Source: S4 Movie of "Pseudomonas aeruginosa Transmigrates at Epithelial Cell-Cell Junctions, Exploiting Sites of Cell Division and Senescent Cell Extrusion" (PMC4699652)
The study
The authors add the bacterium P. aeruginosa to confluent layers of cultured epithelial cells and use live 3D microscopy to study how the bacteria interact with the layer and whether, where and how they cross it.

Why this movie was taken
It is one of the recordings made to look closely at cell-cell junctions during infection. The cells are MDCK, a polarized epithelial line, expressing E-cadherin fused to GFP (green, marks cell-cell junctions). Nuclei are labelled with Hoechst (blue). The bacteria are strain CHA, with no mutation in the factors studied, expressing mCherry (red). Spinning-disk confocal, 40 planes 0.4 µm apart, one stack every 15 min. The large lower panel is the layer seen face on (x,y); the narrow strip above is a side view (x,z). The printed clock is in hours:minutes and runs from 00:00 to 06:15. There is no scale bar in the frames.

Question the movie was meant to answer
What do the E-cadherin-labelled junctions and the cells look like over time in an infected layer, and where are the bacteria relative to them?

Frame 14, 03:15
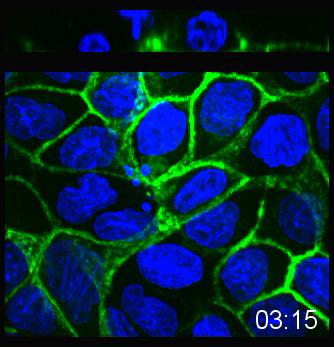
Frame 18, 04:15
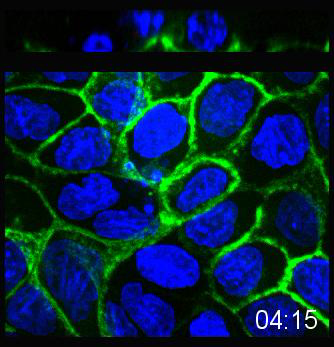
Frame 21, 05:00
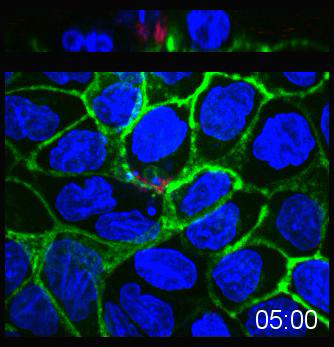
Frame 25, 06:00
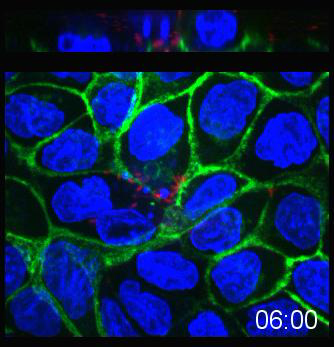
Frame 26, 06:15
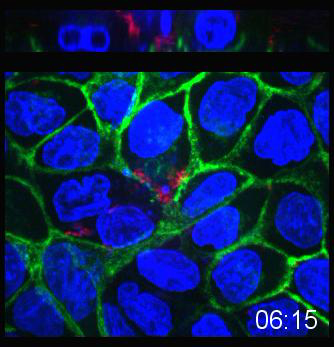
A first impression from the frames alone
The repaired contact begins to fail before bacteria are resolved there, then opens as they arrive. Seen: E-cadherin bridges the dead cell's site at about 03:00. The three-cell meeting point dims from 03:45 to 04:15, the first mCherry trace follows at 04:30, and the line is interrupted by 05:30. Inference: the neighbours made a first contact that did not mature, perhaps because DNA-containing debris stayed wedged in it, and bacteria exploited a repair already failing. Alternatively, a few unresolved bacteria or secreted factors weakened it first. The delay between closure and opening suggests a vulnerable window after extrusion, rather than entry only while the dying cell leaves.

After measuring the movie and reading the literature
Closed cell seams open as bacteria reach them
After a dying cell was pushed out, its neighbours joined up for about an hour and the seam then came apart at nearly the same moment bacteria appeared above it; a cell-division site in a second movie did much the same, so it remains open whether the bacteria or the cells began the opening.

When an epithelial cell dies, its neighbours push it out and join beneath it. The first reader proposed that in this movie the new seam closed, began failing before bacteria came, and then opened. What the claim most needs, uninfected extrusions and fast full stacks, is not available, and its "before bacteria" part is not confirmed.

Closing and reopening are real at 1 of 1 extrusion sites. The weakest E-cadherin point rises from 26-91 grey levels during expulsion to 140-165 at 03:00-03:45, then falls to 107 at 04:15 and 37 at 05:30. From 04:15 to 05:45, 0 of 23 other junction segments had lost as large a fraction. The side view shows thinning over all its planes.

The order is unresolved. The first red signal near the site appears apically at 04:15, one frame earlier than the first reader said, and sits over the notch at 04:30. The first dimming outside control variation is also 04:15. A weaker earlier decline is within control range in the face view (9 of 23 as low at 04:00) and lacks controls in the side view. Unseen bacteria off the sampled line are possible.

A cell-division site in S3 Movie gives a repeat of closure then opening, though of another kind of event. Its weakest link is 227-251 for four frames, then 71 in the next; apical red appears one frame before that. Across these two sites, seams opened within one frame of apical bacteria. I give bacterial triggering of an immature seam about 40%, and cell pulling or remodelling about 35%. Evidence against my readings: the elongated neighbour's area loss is not specific, since another of 5 tracked cells lost as much; an adjoining contact dipped and recovered without resolved bacteria; and red in S3 may be a passing bacterium. The debris idea is weak, as the seam closed brightly below it.

The paper, whose text passages, Figs 2 and 6 and S1-S3 Figs I looked at, reports gaps in newly formed junctions that bacteria use. Its gap image matches 02:30, with the dying nucleus still there, and its next image 05:15. Its model shows a cleft open throughout. The closed period is left out. Related papers I opened describe bacterial attachment to extruded cells and E-cadherin uptake at extrusion junctions.

Verdict: the paper's main point stands. What is left as new is narrow: in 1 extrusion and 1 division, the gap used had been closed first. Cause is untested.

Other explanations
1. Cell pulling or remodelling opens the seam and bacteria use it: about 35%. For: lobes separate from 7-8 px (f14-16) to 13 (f17-18) and 24-26 (f19-20); only the elongated cell's nucleus shortens; extrusion junctions take up E-cadherin. Against: area loss not specific; adjoining contact recovered.
2. Coincidence, or selection of movies for showing entry, so that timing looks tight: about 15%. For: the authors chose 1 movie per type and under 5% of events are exploited. Against: nothing tested here.
3. Wedged DNA debris prevented maturation (first reader's idea): about 5%. Debris stays apical but the seam was bright and continuous beneath it for four frames.
4. Optical artefact: about 5%. Steady green, 0 of 23 controls, all-plane side view agree against it; the side-section shift comes after f19. S3 was checked in the face view only.

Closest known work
Nearest: PMC4699652 (source, opened): same movie, gap in new junction exploited; left as new is only that the seam was closed for four frames first. PMC5770805 (opened, review): transient E-cadherin loss admits one bacterium, others follow; no close-then-open in passages read. PMC5158079 (opened): P. aeruginosa attaches to extruded apoptotic cells over MDCK multicellular junctions; no transmigration seen. PMC2869327 (opened): Listeria uses extrusion junctions with high E-cadherin endocytosis; different bacterium. PMC6801678 and PMC4816407: abstracts only.

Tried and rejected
My first report preferred neighbour contraction (45%) and said S3 did not repeat, by eye. Measurement overturned both: shrinkage is not unique and S3 does close then open. A fixed-box S3 measure was superseded because cells move. A control set of 150 segments sharing one weak link was replaced by 23 distinct ones. Raw red was unusable from codec edges. Near-site bacteria at f17 rejected (6-7, background). Seven literature searches found no close-then-reopen report at an extrusion site; only open-access titles and abstracts were searched.

